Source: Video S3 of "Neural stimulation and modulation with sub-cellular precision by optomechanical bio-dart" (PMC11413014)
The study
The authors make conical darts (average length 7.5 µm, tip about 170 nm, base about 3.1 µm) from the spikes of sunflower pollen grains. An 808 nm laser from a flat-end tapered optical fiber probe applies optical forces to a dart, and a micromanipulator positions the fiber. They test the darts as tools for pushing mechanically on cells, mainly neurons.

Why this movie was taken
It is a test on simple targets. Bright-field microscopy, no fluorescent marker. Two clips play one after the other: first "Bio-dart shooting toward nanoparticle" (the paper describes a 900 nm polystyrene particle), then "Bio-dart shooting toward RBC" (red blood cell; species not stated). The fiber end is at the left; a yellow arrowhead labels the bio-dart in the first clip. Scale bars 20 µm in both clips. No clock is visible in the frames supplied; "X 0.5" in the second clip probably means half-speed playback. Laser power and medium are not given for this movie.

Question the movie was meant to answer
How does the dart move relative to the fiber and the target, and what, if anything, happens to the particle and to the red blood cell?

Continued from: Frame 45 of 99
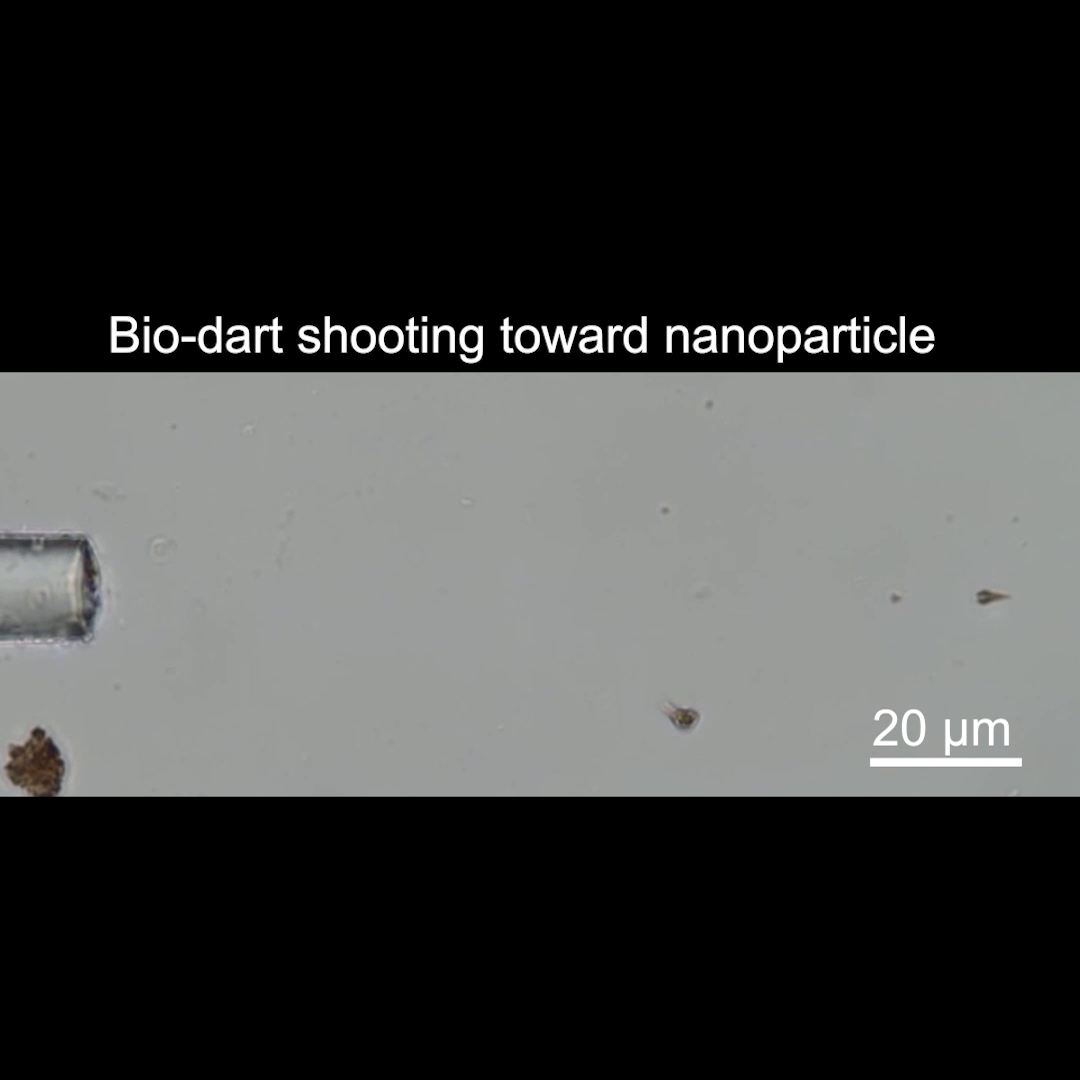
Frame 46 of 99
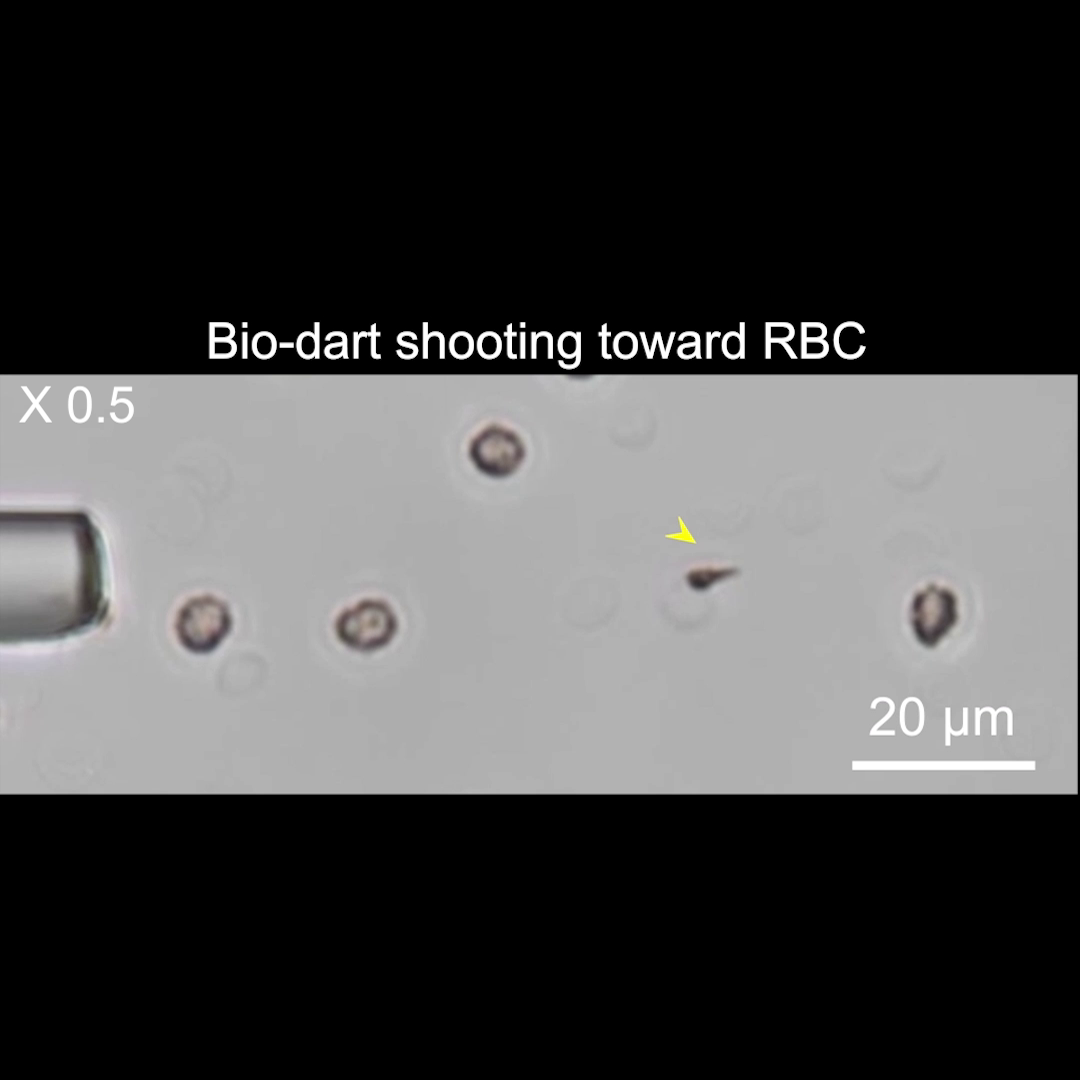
The movie cuts to the second test, so nothing here continues the first shot. The target is now probably the red blood cell about 19 µm ahead of a new exine dart, although no cell is labelled.

The dense cells look unlike smooth biconcave discs: they are about 6 µm across, with bumpy rims and mottled centres, as in crenated cells (echinocytes). Crenation can follow water loss, ATP depletion or contact with glass, and crenated cells are generally stiffer than normal discs, so this target may dent less than a healthy one. It already looks angular, about 5 by 7 µm, before any contact. The faint rings may be ghosts that have lost haemoglobin, or out-of-focus cells.

The dart, about 6 µm long, already sits some 63 µm from the fiber near its axis, tip forward but tilted roughly 13° away from the cell's side. The cell's centre lies about 4 µm off that axis, so a glancing hit or a miss is possible. One frame cannot show whether the dart is moving.

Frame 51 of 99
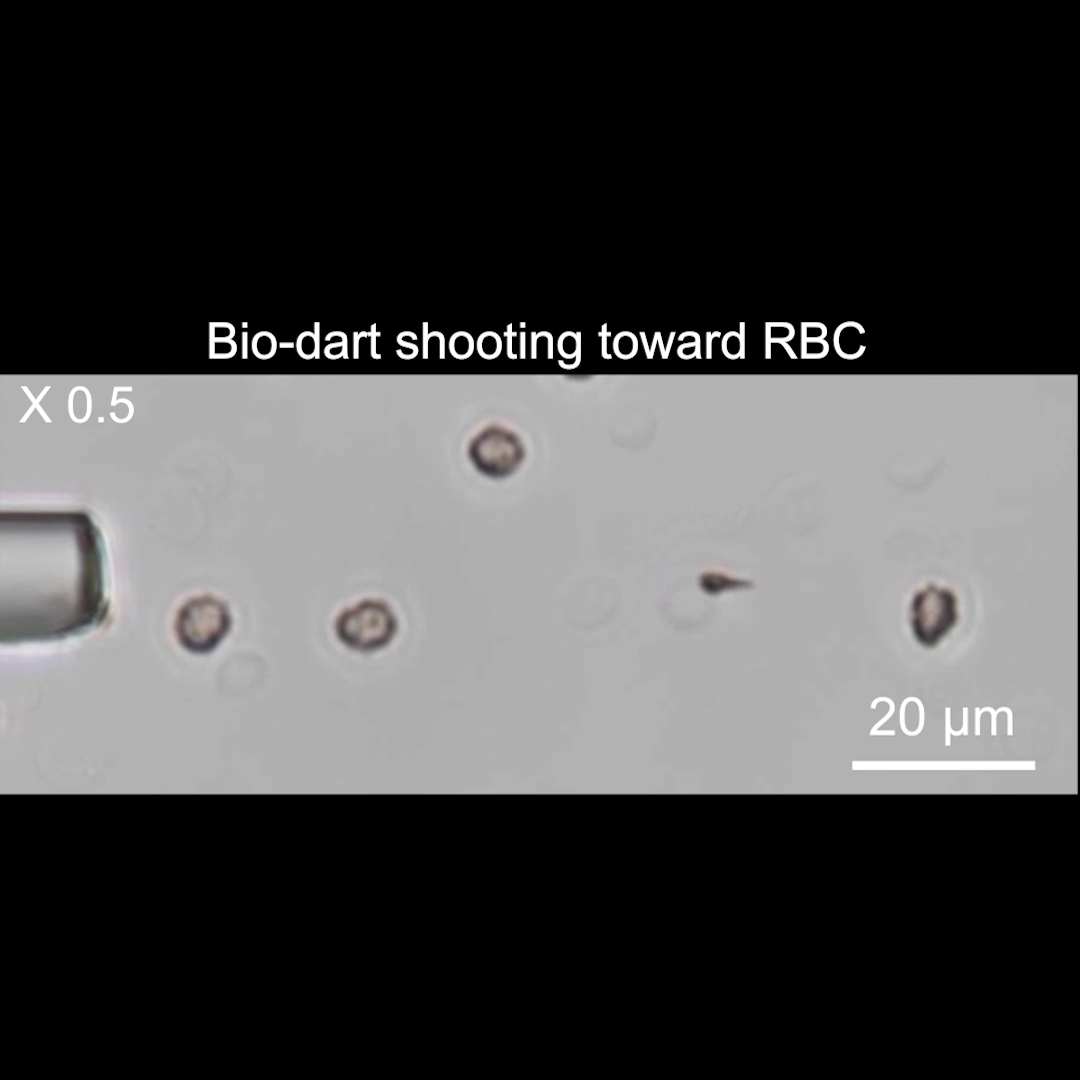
The exine dart turns parallel to the fiber axis, but the fiber's light does not yet seem to be driving it hard. The cone swings about 13°, from tilting away from the target red cell's side to pointing almost along the axis or very slightly toward the cell. It creeps forward only about 1.4 µm, roughly 0.3 µm per frame and slowing, and slides about 0.6 µm toward the cell's side. Even allowing for half-speed playback, that is far below the first clip's fast phase, so the laser may be off or weak. Weak light could be aligning the cone, but Brownian rotation and drift could also produce a change this small. A slow current is possible too: the neighbouring cells and faint rings stay put, but probably because they rest on the glass, so they would not reveal it.

The target cell keeps its position and angular shape, so nothing has acted on it measurably. About 17 µm of water still separates it from the tip, which is roughly level with the cell's near edge, so a glancing hit remains possible.

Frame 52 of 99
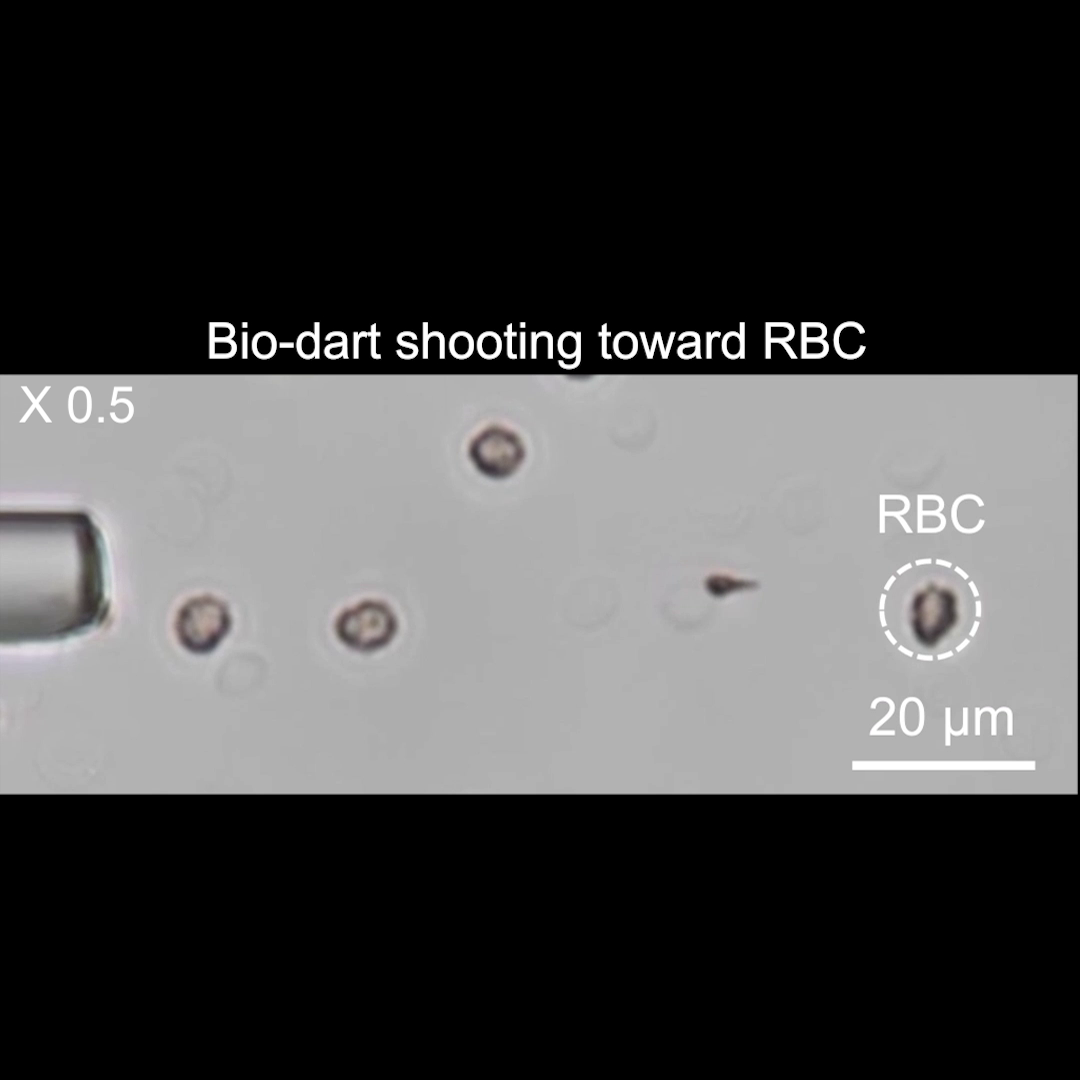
The exine dart keeps drifting slowly toward the red cell, with no sign yet of a harder push. It moves about 0.7 µm forward, but this clip shows each recorded image about twice, so this step is no longer than the roughly 0.5 to 0.9 µm between earlier recorded images. Its broad base also shifts slightly toward the cell's side, leaving the cone almost parallel to the fiber axis. Weak light holding the cone in line would fit, but a slow local drift or Brownian rotation could do the same over so small a change.

The label confirms that the angular cell is the red blood cell target. It keeps its position and its pre-existing shape, so neither the light nor any water pushed ahead of the dart has measurably affected it. About 16.5 µm still separates it from the tip, which remains level with the edge of the cell rather than its centre, so a glancing contact is still more likely than a central hit.

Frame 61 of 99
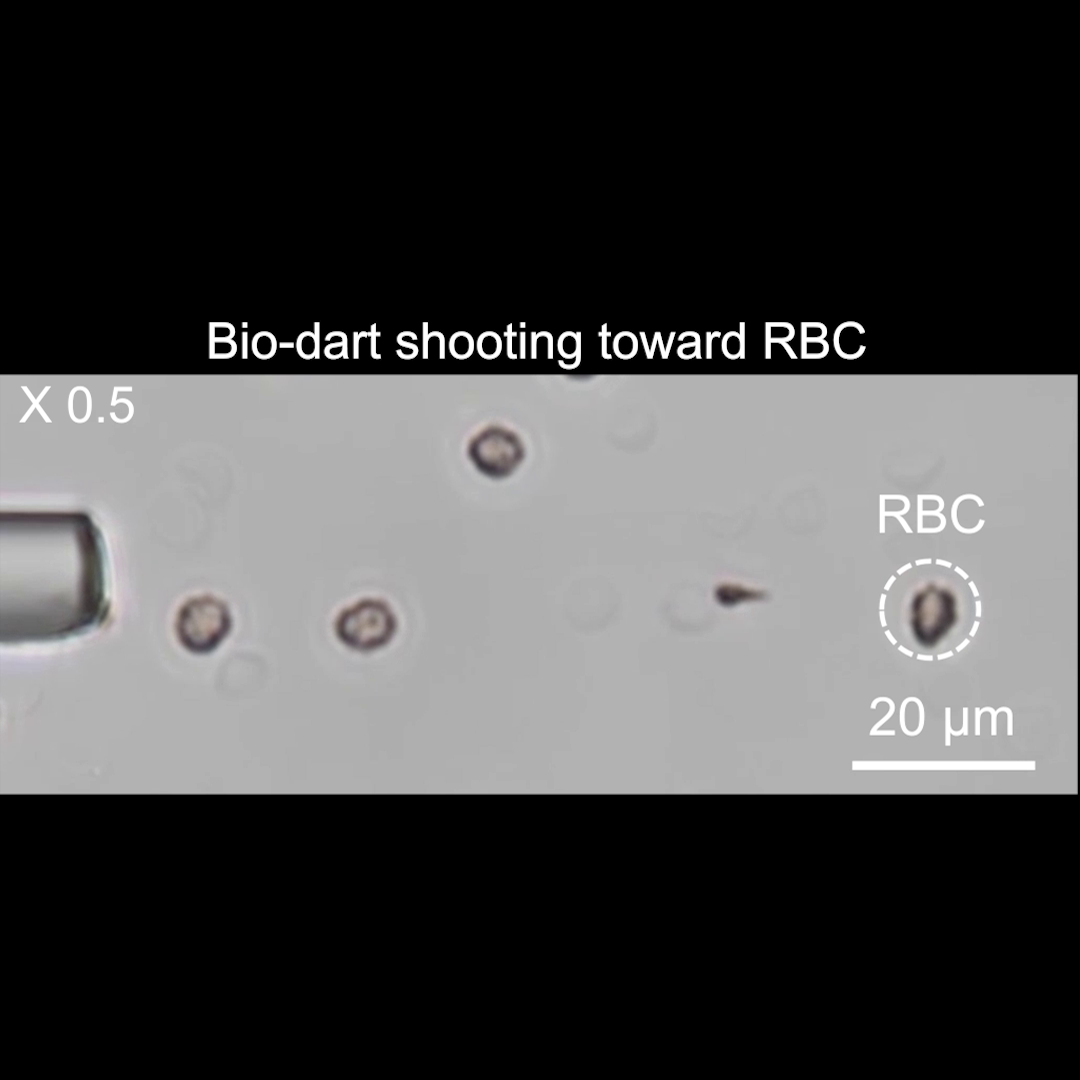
The exine dart is drifting rather than being shot, and its forward motion dies away. Over nine frames the cone moves only about 1.1 µm forward, in ever smaller steps that reach almost zero by the end, while it slides about as far sideways toward the cell's line, away from the fiber's geometric axis.

That sideways slide does not fit a beam centred on the axis drawing the dart inward. It keeps the same direction in every new image, at a nearly even pace, so a slow local drift or an off-axis or angled beam explains it better than Brownian motion alone, with the laser otherwise weak or off. The neighbouring cells and faint rings stay put, but they seem fixed to the glass, so they do not rule out gentle flow.

The red cell shows no measurable shift or deformation across the remaining 15 to 16 µm of water. The drift improves the aim: the tip now points within the cell's profile, about 2 µm from its centreline, so contact less glancing than I expected is possible.

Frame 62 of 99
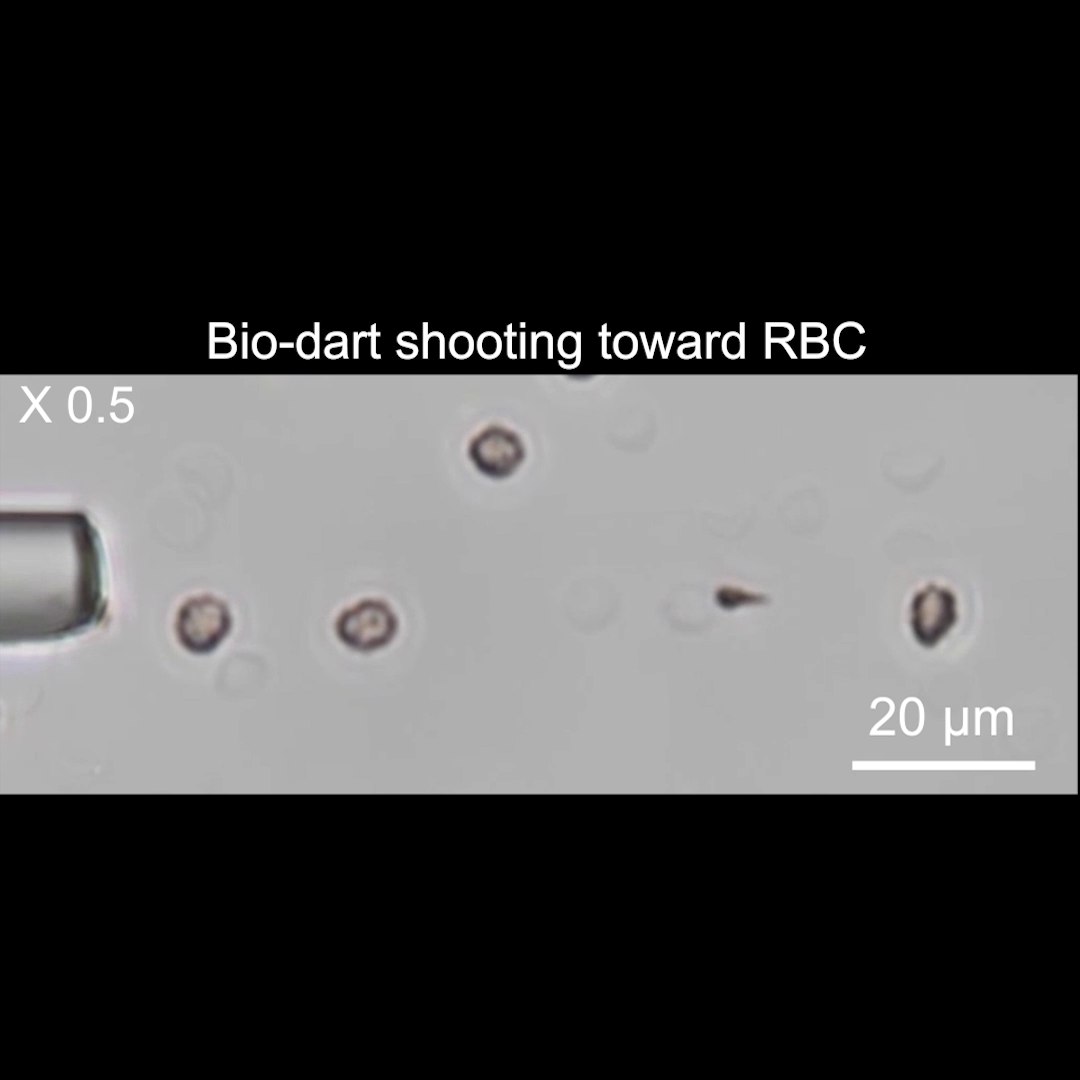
The exine dart still drifts rather than shoots. In one frame it makes no measurable forward progress, but slides about 0.3 µm sideways toward the red cell's centreline, with the tip perhaps dipping a few degrees the same way. Scattered light strong enough to fire the dart should push it forward, so the laser is probably still weak or off along the dart's path. This step continues the earlier slide at the same pace, which favours a persistent cause such as slow local drift or an off-axis beam over pure Brownian motion. The fiber end may also shift back by about 0.3 µm, possibly a small aiming adjustment, but that is near the limit of what can be resolved.

The red cell keeps its position and angular outline across nearly 16 µm of water, so it has not yet responded to anything. The dart's tip now points slightly under 2 µm from the cell's centreline, making a solid hit a little more likely.

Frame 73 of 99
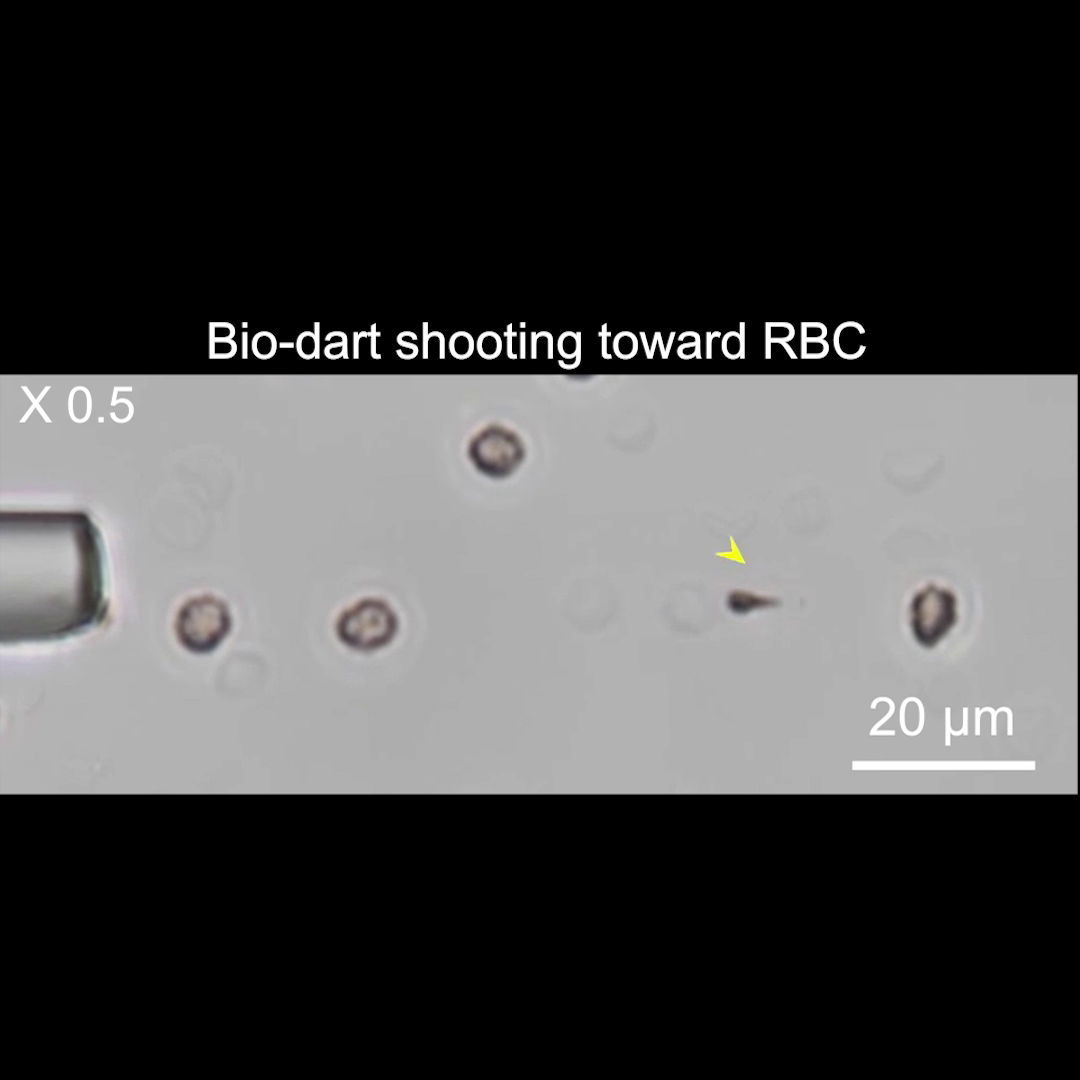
The fiber's light has probably begun to drive the exine dart. For about nine frames the cone makes no measurable forward progress and slides only about 0.5 µm farther toward the red cell's centreline, then within the last two frames it advances about 1.3 µm with the sideways slide gone. The fiber and neighbouring cells stay put, so movement of the fiber does not explain the step. After a long stall, a straight forward advance fits scattering force rising as the laser comes on or strengthens, although a single step leaves a brief drift possible. The arrowhead that now marks the dart may flag the start of the shot, but it is not evidence of force.

The red cell keeps its position and angular outline, with about 14 µm of water still ahead of the tip. The tip lies just over 1 µm from the cell's centreline, so a fairly central hit is possible if the dart holds this course.

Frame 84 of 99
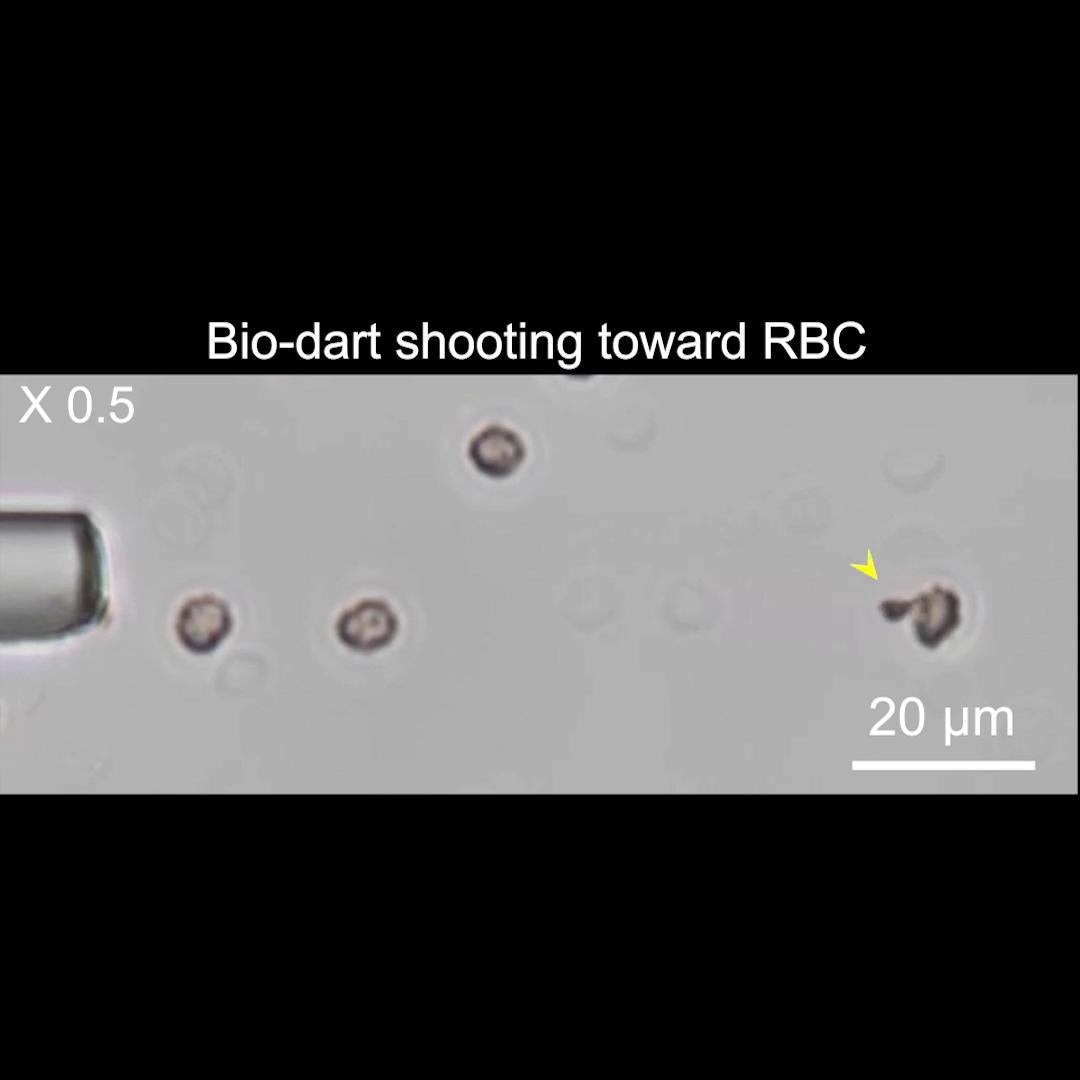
Light drives the exine dart into the red cell, which largely stops it, confirming that the shot began around the last note. The cone stays tip-first and holds an almost straight line while its neighbours stay put. Each recorded image is shown about twice, and between recorded images the dart advances about 2.4, then 2.7, then 3.2 µm just before contact; one 6.4 µm jump among these is probably a skipped image. Its tip meets the cell about 1.5 µm off-centre. Two frames later the dart has gone only about 2 µm farther, and it then nearly halts.

The cell shifts forward only about 0.3 µm, suggesting that it is anchored, probably to the glass, although a drop in laser power could also help stop the dart. Its rim turns irregular and seems to open at the contact, where the tip disappears over or into the outline by roughly 2 µm. Local denting of the membrane and spectrin skeleton is likely, but bright field cannot exclude piercing, the tip lying above or below the cell, or slight cell rotation.

The dart's base then swings sideways about 0.7 µm, as if pivoting around a tip held by the cell.

